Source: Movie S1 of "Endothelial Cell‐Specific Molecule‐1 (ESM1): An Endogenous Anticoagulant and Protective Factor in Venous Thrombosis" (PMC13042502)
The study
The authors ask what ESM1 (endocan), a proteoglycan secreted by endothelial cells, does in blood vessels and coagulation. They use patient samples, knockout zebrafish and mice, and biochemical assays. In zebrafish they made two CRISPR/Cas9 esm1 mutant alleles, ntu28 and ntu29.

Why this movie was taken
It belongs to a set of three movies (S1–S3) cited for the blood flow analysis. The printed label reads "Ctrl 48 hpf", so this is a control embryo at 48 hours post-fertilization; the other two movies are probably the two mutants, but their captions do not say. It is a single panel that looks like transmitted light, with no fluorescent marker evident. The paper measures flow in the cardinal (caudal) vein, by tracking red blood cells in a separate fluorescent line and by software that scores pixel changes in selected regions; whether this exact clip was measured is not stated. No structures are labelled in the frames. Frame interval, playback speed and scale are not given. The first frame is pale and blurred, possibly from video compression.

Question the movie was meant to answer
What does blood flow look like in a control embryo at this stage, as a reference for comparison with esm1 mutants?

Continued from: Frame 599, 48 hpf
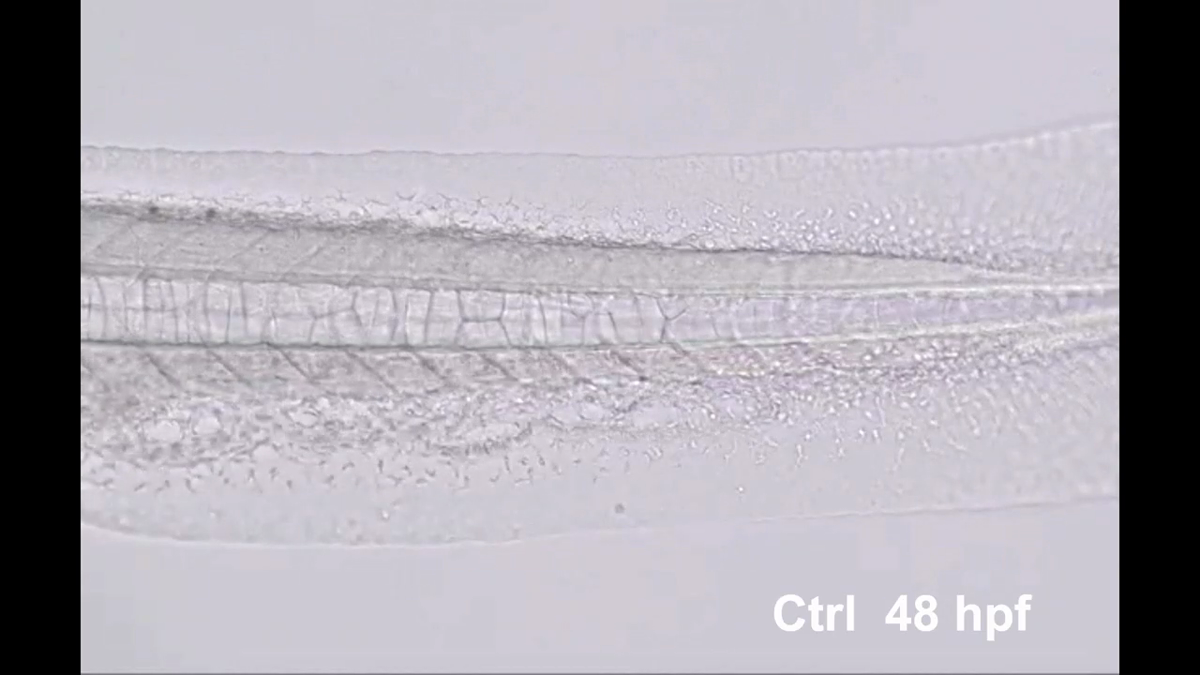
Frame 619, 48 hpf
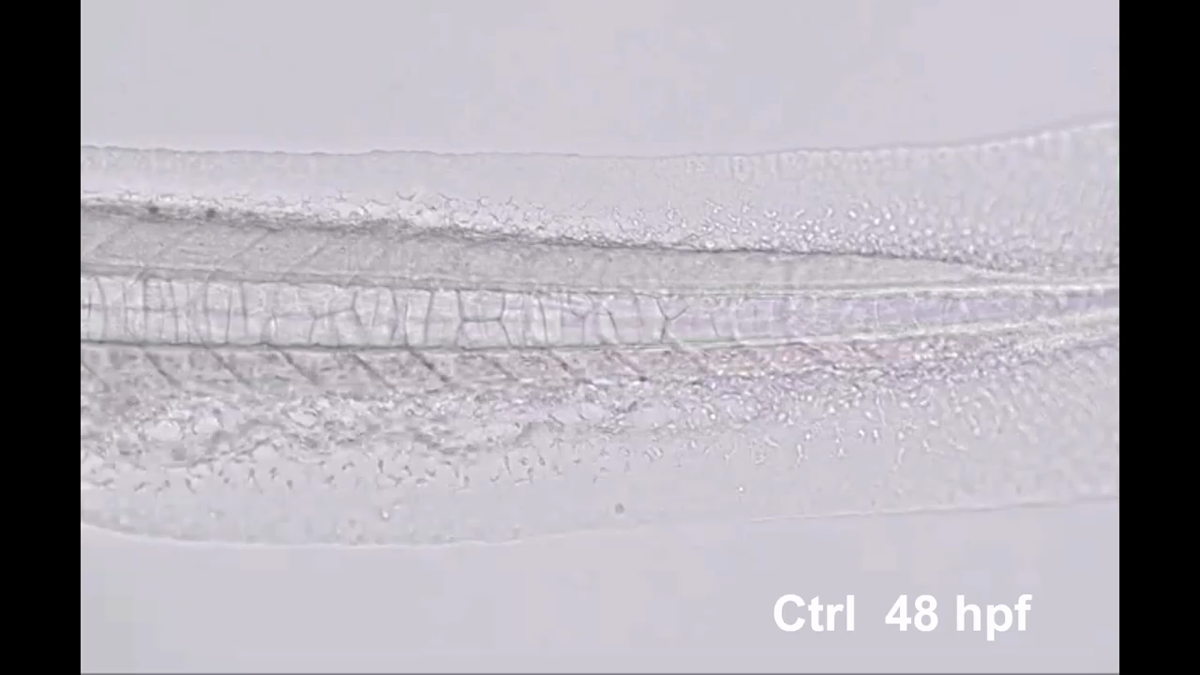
The circulation ends the movie as it began, with red cells pulsing tailward beneath the notochord and returning trunkward through plexus and vein. A little more than one arterial surge falls in this interval. The spots that break up the even grain are passing cells, and the softer image does not mark slower flow.

In the narrow side channel, the last red cells move slowly through its trunkward end toward the vein and have not all left when the movie stops. In the middle of the plexus, the curved line disperses while cells still stream along both sides of the clear area, so its weaker outline is an effect of image softening and the island remains in place.

A faint pinkish cast along the tailward artery is in keeping with moving red cells but is too slight to measure more blood. No stationary mass is present at the turn, in the plexus or in the vein, which makes this control's main loop open from start to finish.

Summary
At 48 hpf, this control's tail carries an open circulatory loop. Red cells run tailward in the caudal artery just beneath the notochord, the loop bends in a hairpin near the tail tip, and the cells return trunkward through venous channels that merge into one caudal vein. The arterial stream surges about once every 15 frames, some 41 times in the movie, and between surges falls to roughly a third of the venous pace. The vein is steadier. Blood also climbs dorsally in at least two intersegmental vessels.

The pale opening frames show no flow. After that, the loop keeps one layout and pace to the end. A narrow side channel dorsal to the vein passes red cells in single file, some pausing for a few beats before moving on. The embryo jolts once, by about two per cent of a muscle segment, without disturbing flow. Notochord, muscle and fin otherwise stay in place.

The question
The movie answers it well for direction, pulse and patency. Normal flow in this embryo is continuous and pulsatile in the artery, smoother in the vein, and free of stationary blood at the turn and in the plexus. Stills show it poorly; successive frames show it clearly, and the lone cells in the side channel are easiest to follow.

Absolute speed is not available, because scale and playback rate are unstated and the video repeats camera images unevenly. In relative terms, vein cells cover about a quarter of a muscle segment per camera image. A published heart rate at 48 hpf is 142 beats per minute [PMC8589177]; 15 frames per beat would give 120 at 30 frames per second. Direction at the extreme tip was not resolved.

The companion clips, labelled as the two mutants, have arrows at reddish, largely stationary patches in the tailward plexus and near the turn, while blood still moves elsewhere. This control shows no such patch. One embryo of each cannot show how often that happens.

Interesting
First, red cells skirt the clear areas and never enter them. They are probably tissue islands between channels, like the meshes that reshape as this plexus simplifies [PMC10706262]. I am fairly sure that they are not perfused, unsure what cells they hold. An endothelial reporter with labelled red cells would tell.

Second, the side channel receives about four cells in the first third of the movie and about six or seven in each later third. It may be opening, or this may be chance; confidence is low. Longer imaging, with its width measured, would decide. Its brief, reversible halts also matter for the mutants: a pause alone is not a clot, so persistence should be scored.

Third, the pulse is strong in the artery and weak in the vein, as expected if the bed between them absorbs it. I am confident of the difference, less so of its size, given uneven frame sampling. Uncompressed high-speed imaging of both vessels would measure it, and would show whether stationary blood in esm1 mutants changes the pulse.

